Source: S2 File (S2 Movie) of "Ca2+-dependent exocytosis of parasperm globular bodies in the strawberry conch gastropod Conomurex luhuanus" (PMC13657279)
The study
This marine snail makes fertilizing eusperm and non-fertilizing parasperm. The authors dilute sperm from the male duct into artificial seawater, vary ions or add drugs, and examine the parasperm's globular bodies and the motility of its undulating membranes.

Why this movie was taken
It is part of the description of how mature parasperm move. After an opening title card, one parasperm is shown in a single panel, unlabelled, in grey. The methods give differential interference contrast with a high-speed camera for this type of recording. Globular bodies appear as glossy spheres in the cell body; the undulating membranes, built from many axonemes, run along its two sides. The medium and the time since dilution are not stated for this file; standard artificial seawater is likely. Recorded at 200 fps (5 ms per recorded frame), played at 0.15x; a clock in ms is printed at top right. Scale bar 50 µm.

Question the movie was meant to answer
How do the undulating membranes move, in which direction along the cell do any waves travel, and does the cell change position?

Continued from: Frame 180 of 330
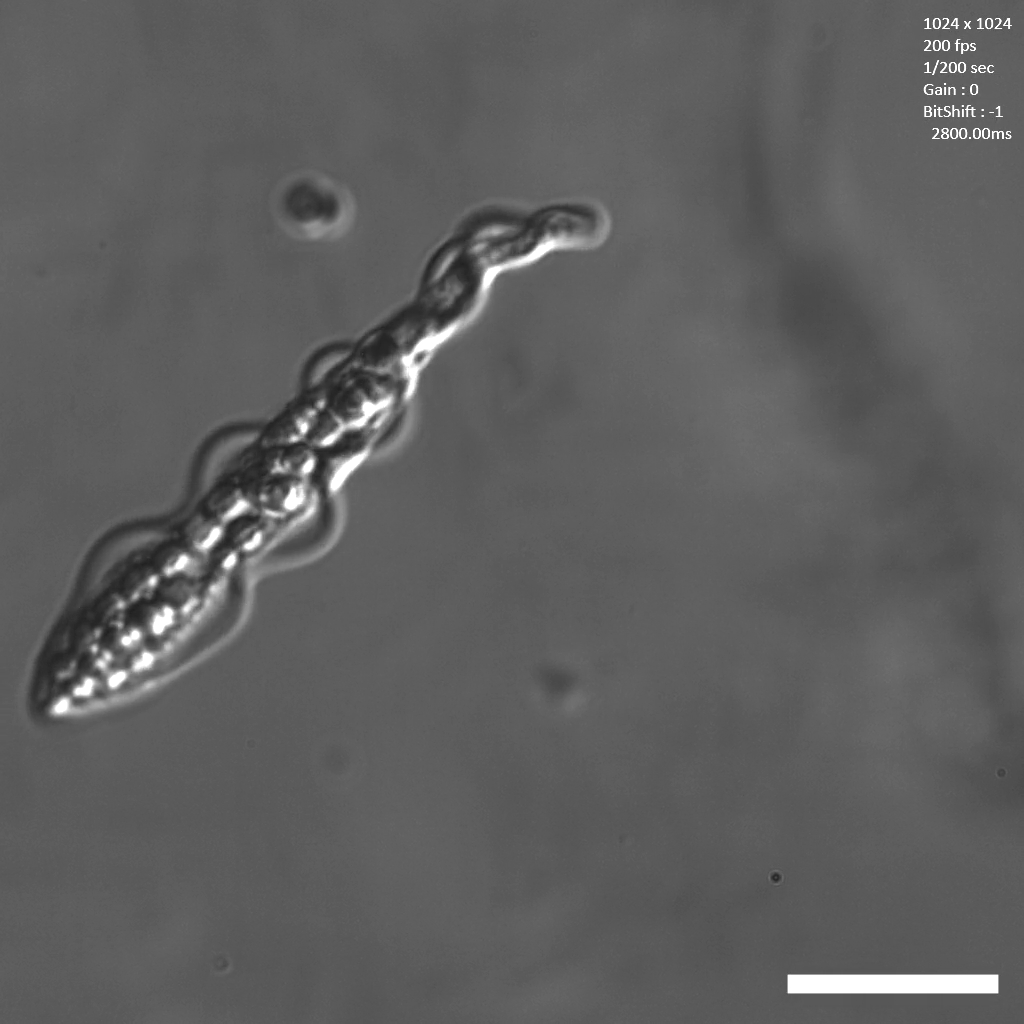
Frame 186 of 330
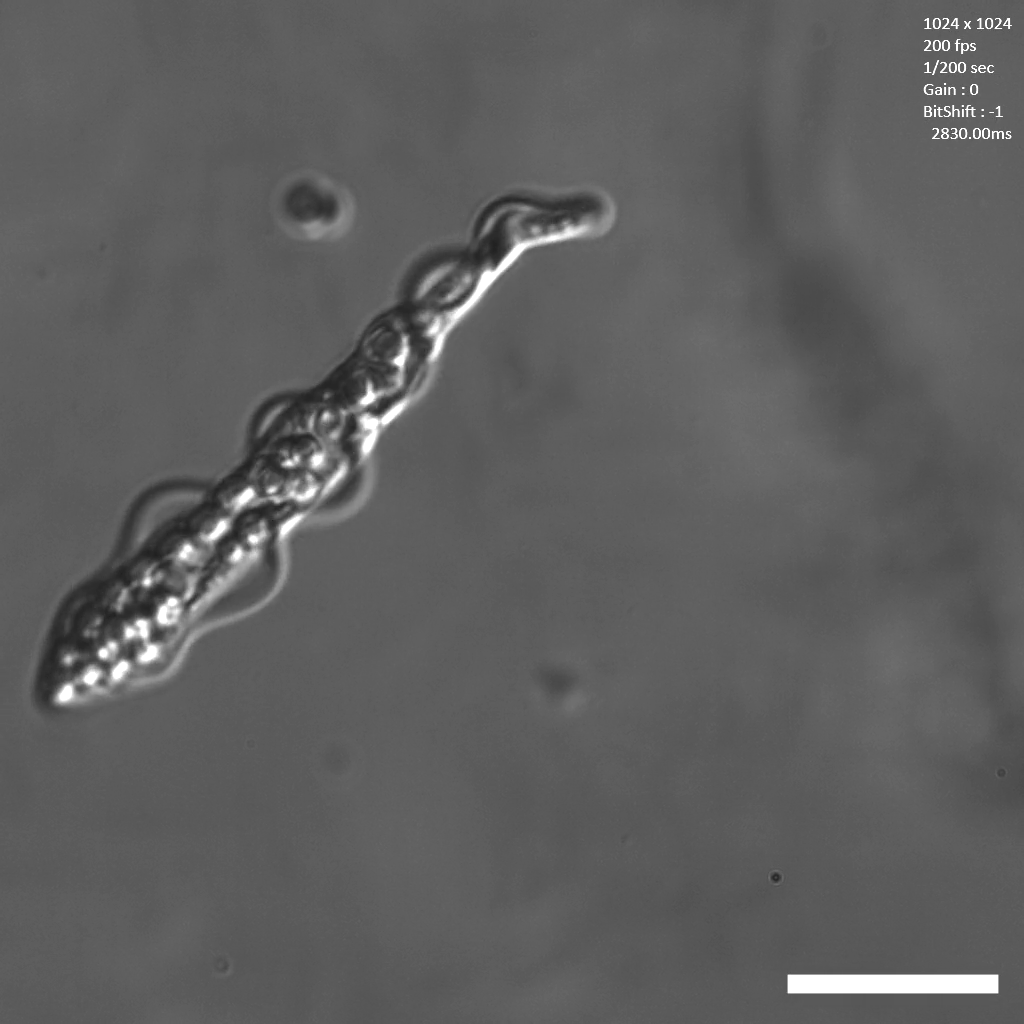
The parasperm's two undulating membranes propagate bends rearward at nearly the same rate, through a little over half a beat. Over 30 ms, matched crests on both flanks slide about 17–21 µm, or roughly 570–700 µm/s. A shared rate favours similar axonemal activity on both sides, although it does not prove coupling.

The foremost loop moves onto the neck while another rises behind the tip, so bends keep starting there. Over the foremost globular bodies the outline is now down to about 21 µm, little more than the cell body itself, so the membranes there are nearly edge-on while those toward the rear still project well. At that end, one crest broadens and nearly merges with the trailing body outline. The axonemes probably bend less strongly there, or the membrane narrows.

Globular bodies keep nearly the same places within the cell as crests pass, and foremost ones come into clearer view. The waves therefore do not visibly carry this cargo. The whole cell advances about 2–3 µm tip-first, still near 80 µm/s.

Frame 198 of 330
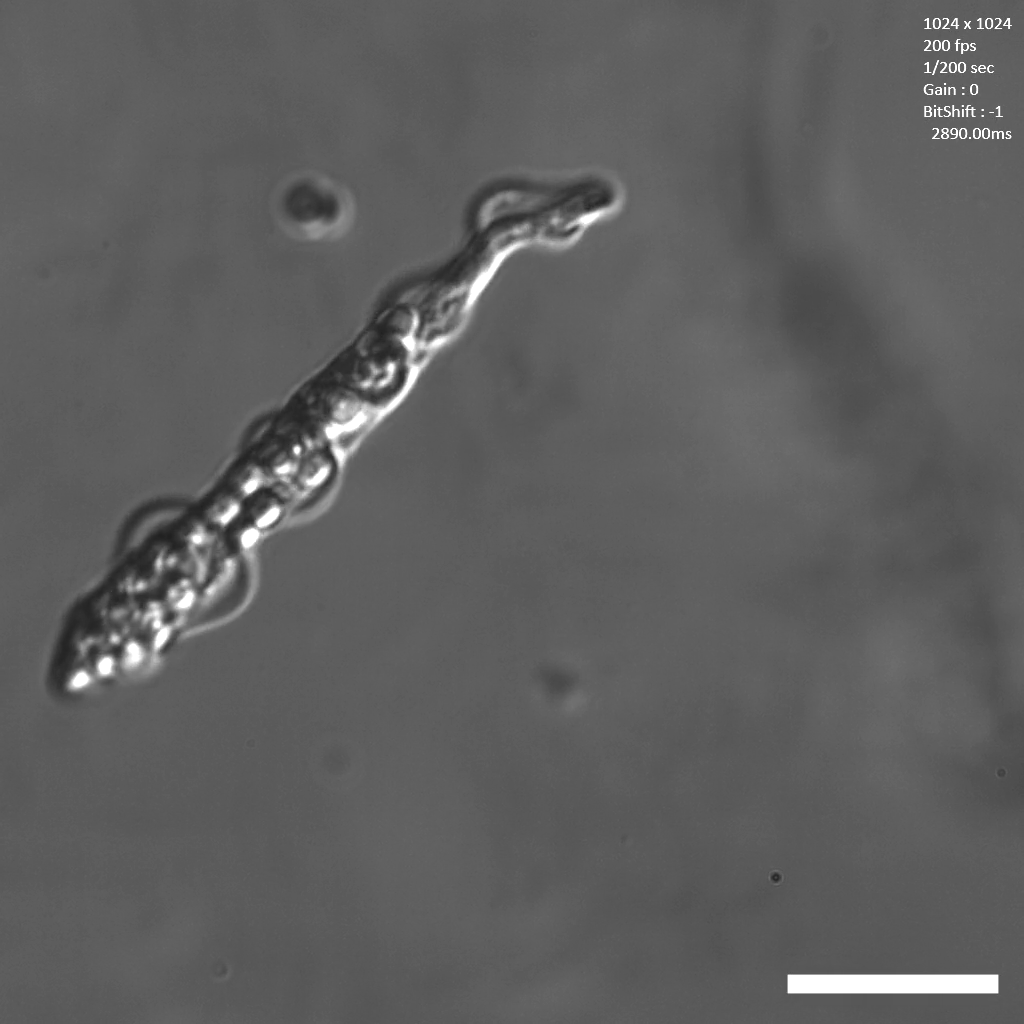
The parasperm's undulating membranes complete slightly more than one further beat, sending bends from the leading tip toward the rear. One crest can be followed along the globule-packed flank for the whole 60 ms. It slides about 40 µm, near 650 µm/s, without stopping or reversing. A small bend also appears beside the tip on the opposite flank, so both membranes now show bends this close to the leading end. Similar tip and neck shapes return after 40–50 ms, again 20–24 beats per second.

Mid-body crests now stand out less, and some globular bodies occupy different places in the outline although the beat is near the same phase. The narrowing that began at the leading end has thus reached mid-body, where the outline falls from about 32 to 26 µm. Rolling explains this better than weaker bending, because it also moves the globular bodies and because the narrowing passes along the cell in order. The globular bodies remain intact. Tip and trailing end advance about 4–5 µm, so swimming holds near 80 µm/s.

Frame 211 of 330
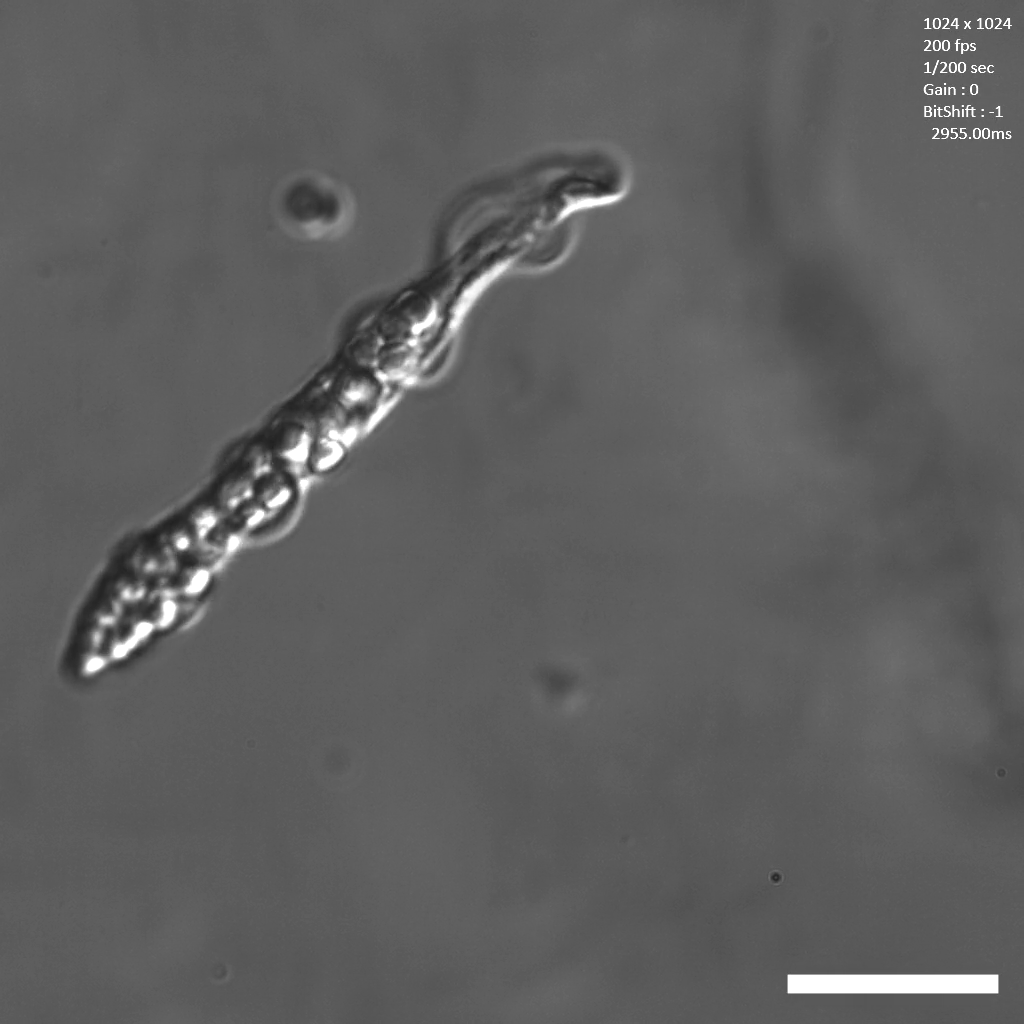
The parasperm's two undulating membranes keep a steady beat of about 22 per second while the cell rolls around its long axis. The tip and neck loops return to nearly the same positions 45 ms later at three successive phases of the beat, so rhythm near the leading end is stable. On the globule-packed flank a mid-body loop slides rearward to its predecessor's place in one such beat, about 28 µm, or 600–650 µm/s.

What does not repeat is informative. At matching phase, the opposite membrane's large loop over the rear half nearly disappears from the outline, and globular bodies take new places across the cell width. Rolling explains both, turning that stretch of membrane edge-on; weaker bending alone would not rearrange the globular bodies. Meanwhile the outline over the foremost globular bodies and neck widens again, so this leading stretch has already passed edge-on. The membranes probably wind around the cell, with the rear lagging behind the front as it turns.

Tip and trailing end advance about 5 µm in 65 ms, near 75–80 µm/s, with globular bodies intact.

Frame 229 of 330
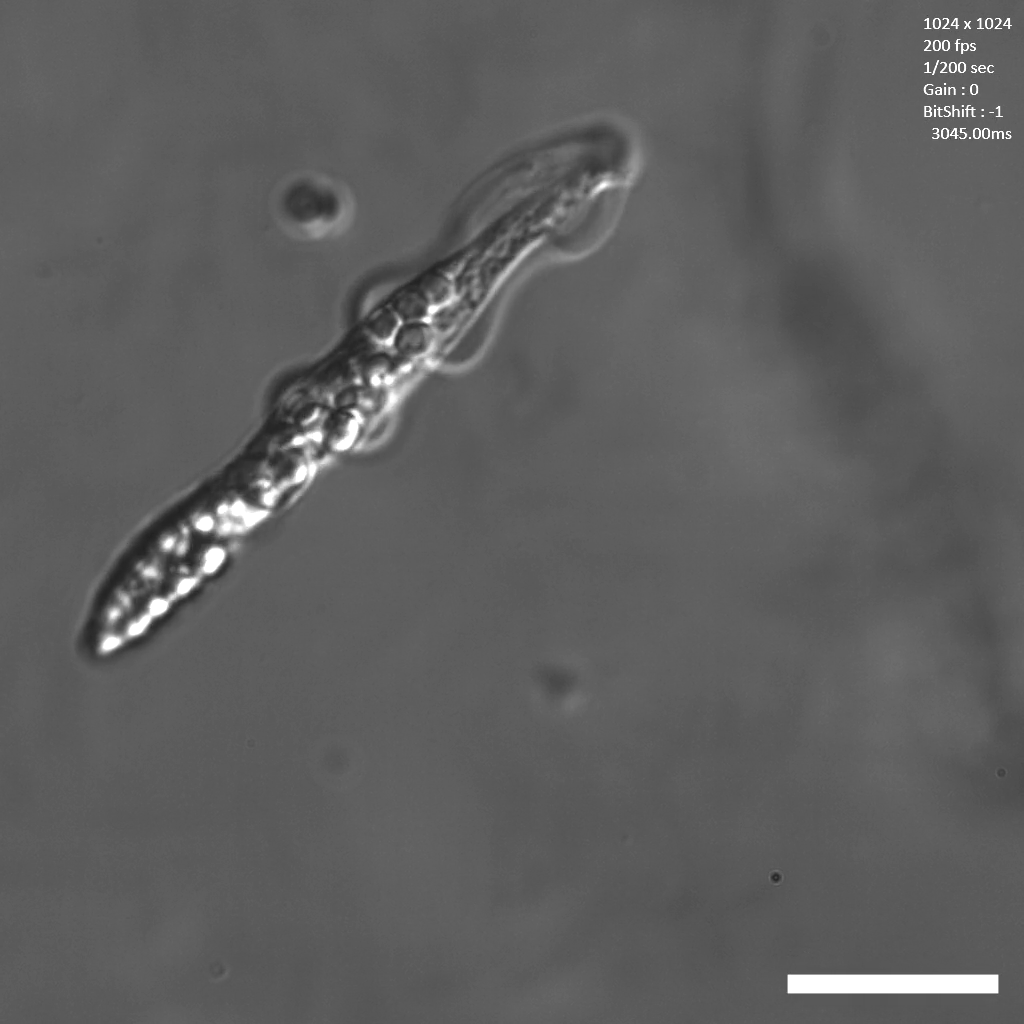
The parasperm keeps swimming tip-first as two more membrane beats pass, and one bend can now be followed from the neck to mid-body. This loop travels rearward for all 90 ms, covering about 55 µm (near 600 µm/s) without reversing. It looks narrower on the way, and loops on its flank are nearly 40 µm apart at the neck but under 30 µm at mid-body. The other flank shows an even spacing near 30 µm at the same time, so the viewing angle may explain this better than a wave that slows.

Loops on the opposite membrane re-emerge over the front half, so their earlier loss probably reflected rolling rather than failed beating. Meanwhile rear loops fade from view and the granular neck looks broader. Front and rear stretches are thus presented differently, suggesting that the membranes wind slightly around the cell. The foremost globular bodies become clearly outlined and remain intact. Both cell ends advance about 6 µm, again near 70 µm/s.

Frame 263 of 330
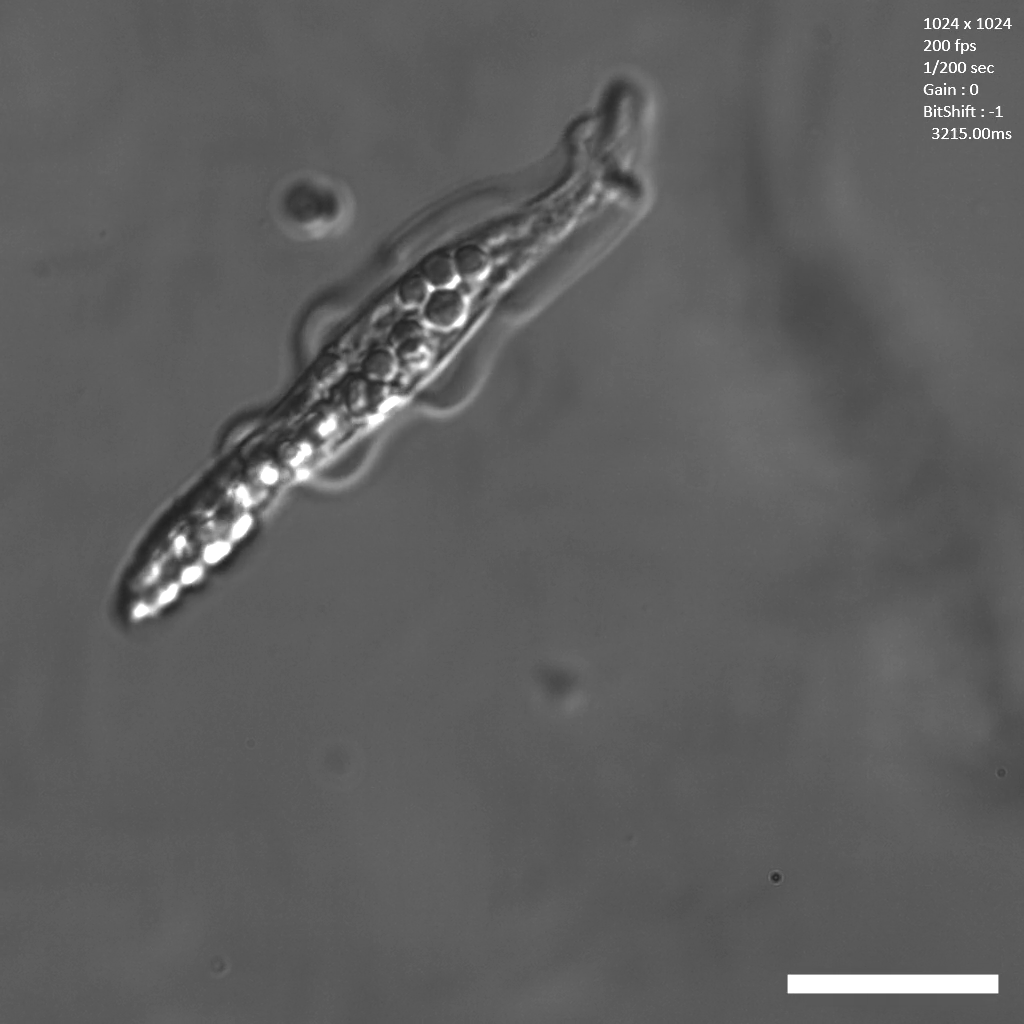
The parasperm sustains its tip-first swimming through about three and a half more beats, showing that dynein-driven bending continues steadily along both undulating membranes. Both flanks beat 21–22 times per second, with crests 30–35 µm apart running rearward near 600 µm/s, as before. The cell itself moves less fast: foremost globular bodies and trailing end advance about 10 µm in 170 ms, near 60 µm/s against 75–80 µm/s some 200 ms earlier.

Rolling carries on through this stretch. The outline widens from about 25 to 37 µm at mid-body and from 29 to 37 µm over the foremost globular bodies, while the rear 40–50 µm, lagging as before, still looks narrow, with its membranes edge-on. The tip now curves toward the flank opposite to the one it curved toward earlier, with membrane folds projecting on both sides of it. A bent tip on a cell that has made about half a turn would look like this. The globule-packed body keeps its heading, so the tip has not visibly steered it.

The foremost four globular bodies keep their order and become more clearly spread across the cell, with no visible discharge.

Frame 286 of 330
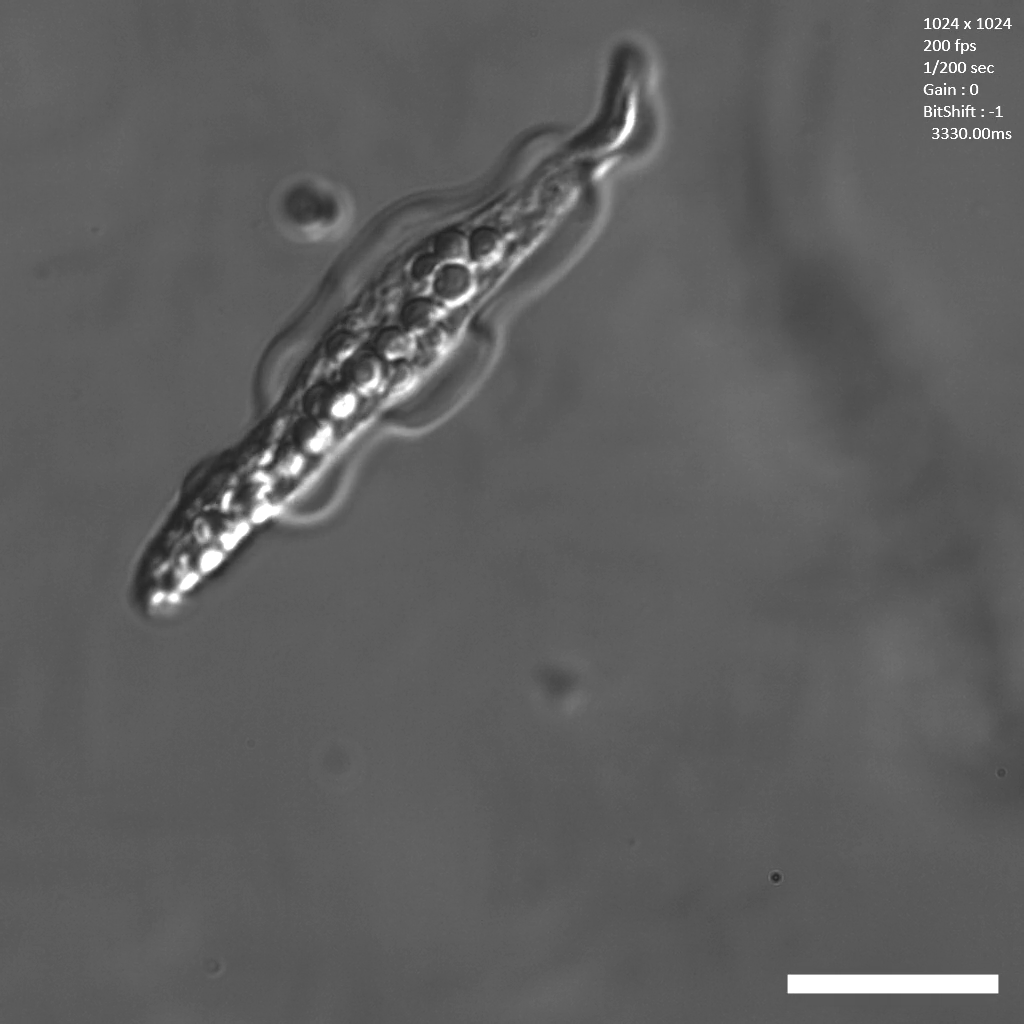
The parasperm keeps swimming tip-first through just over two more beats, but it now gains less ground per beat. Foremost globular bodies and trailing end advance about 6 µm along the cell axis in 115 ms, near 50–55 µm/s. This continues a gradual decline from about 80 µm/s over the last 400 ms. The axonemal rhythm has not slowed: both flanks still beat 21–22 times per second, and a mid-body loop slides rearward about 39 µm in 60 ms (near 650 µm/s). Slip has therefore probably increased. Tilt out of view is unlikely to account for it, because the visible cell length stays near 181 µm.

The heading also begins to change: the globule-packed body turns by about 2° toward the side the tip curves to. The tip's fold closes and opens again with the beat while the curve itself persists. The opposite membrane shows more of its width over the front half, and mid-body approaches its full breadth again, while rear globular bodies change places across the cell, so rolling continues. The globular bodies remain intact.

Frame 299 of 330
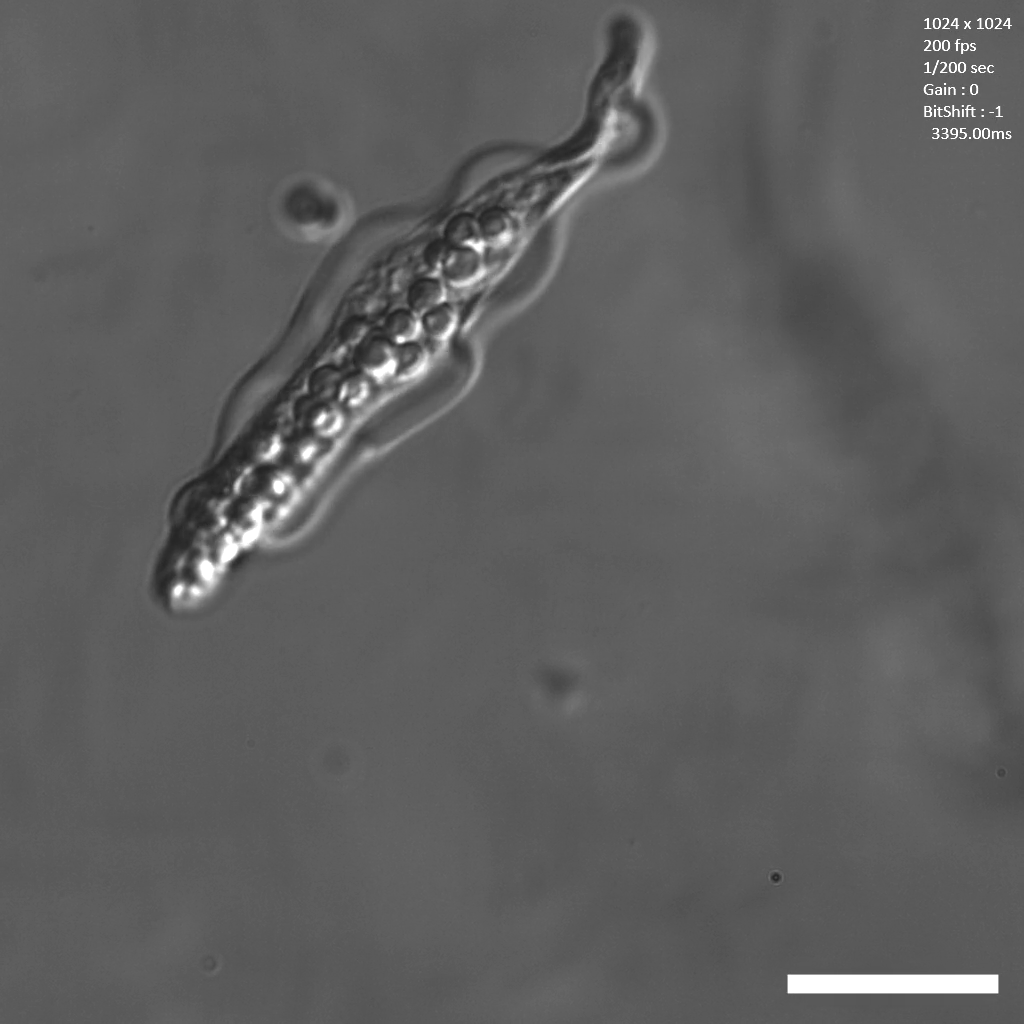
The parasperm starts to regain ground on an unchanged beat, so the preceding dip did not come from weaker axonemal rhythm. Foremost globular bodies and trailing end advance about 4 µm along the cell axis in 65 ms, near 65 µm/s. Membrane shape on both flanks, and the tip's fold, return 45 ms later at three successive phases, so the beat is about 21–22 per second. Swimming speed can thus vary while frequency does not, probably because the grip of the waves on the fluid changes with their shape or with the cell's surroundings.

On the more visible flank, a notch slides about 29 µm rearward to its predecessor's place in one beat, near 650 µm/s. The body turns by nearly 2° more in the same sense as before, perhaps because thrust on the two flanks is slightly unequal or the curved tip deflects it. The outline at mid-body is again near its full width, about 44 µm, as it was some 800 ms earlier, so the cell has probably made about half a turn since then. The front four globular bodies keep their arrangement, with no visible discharge.

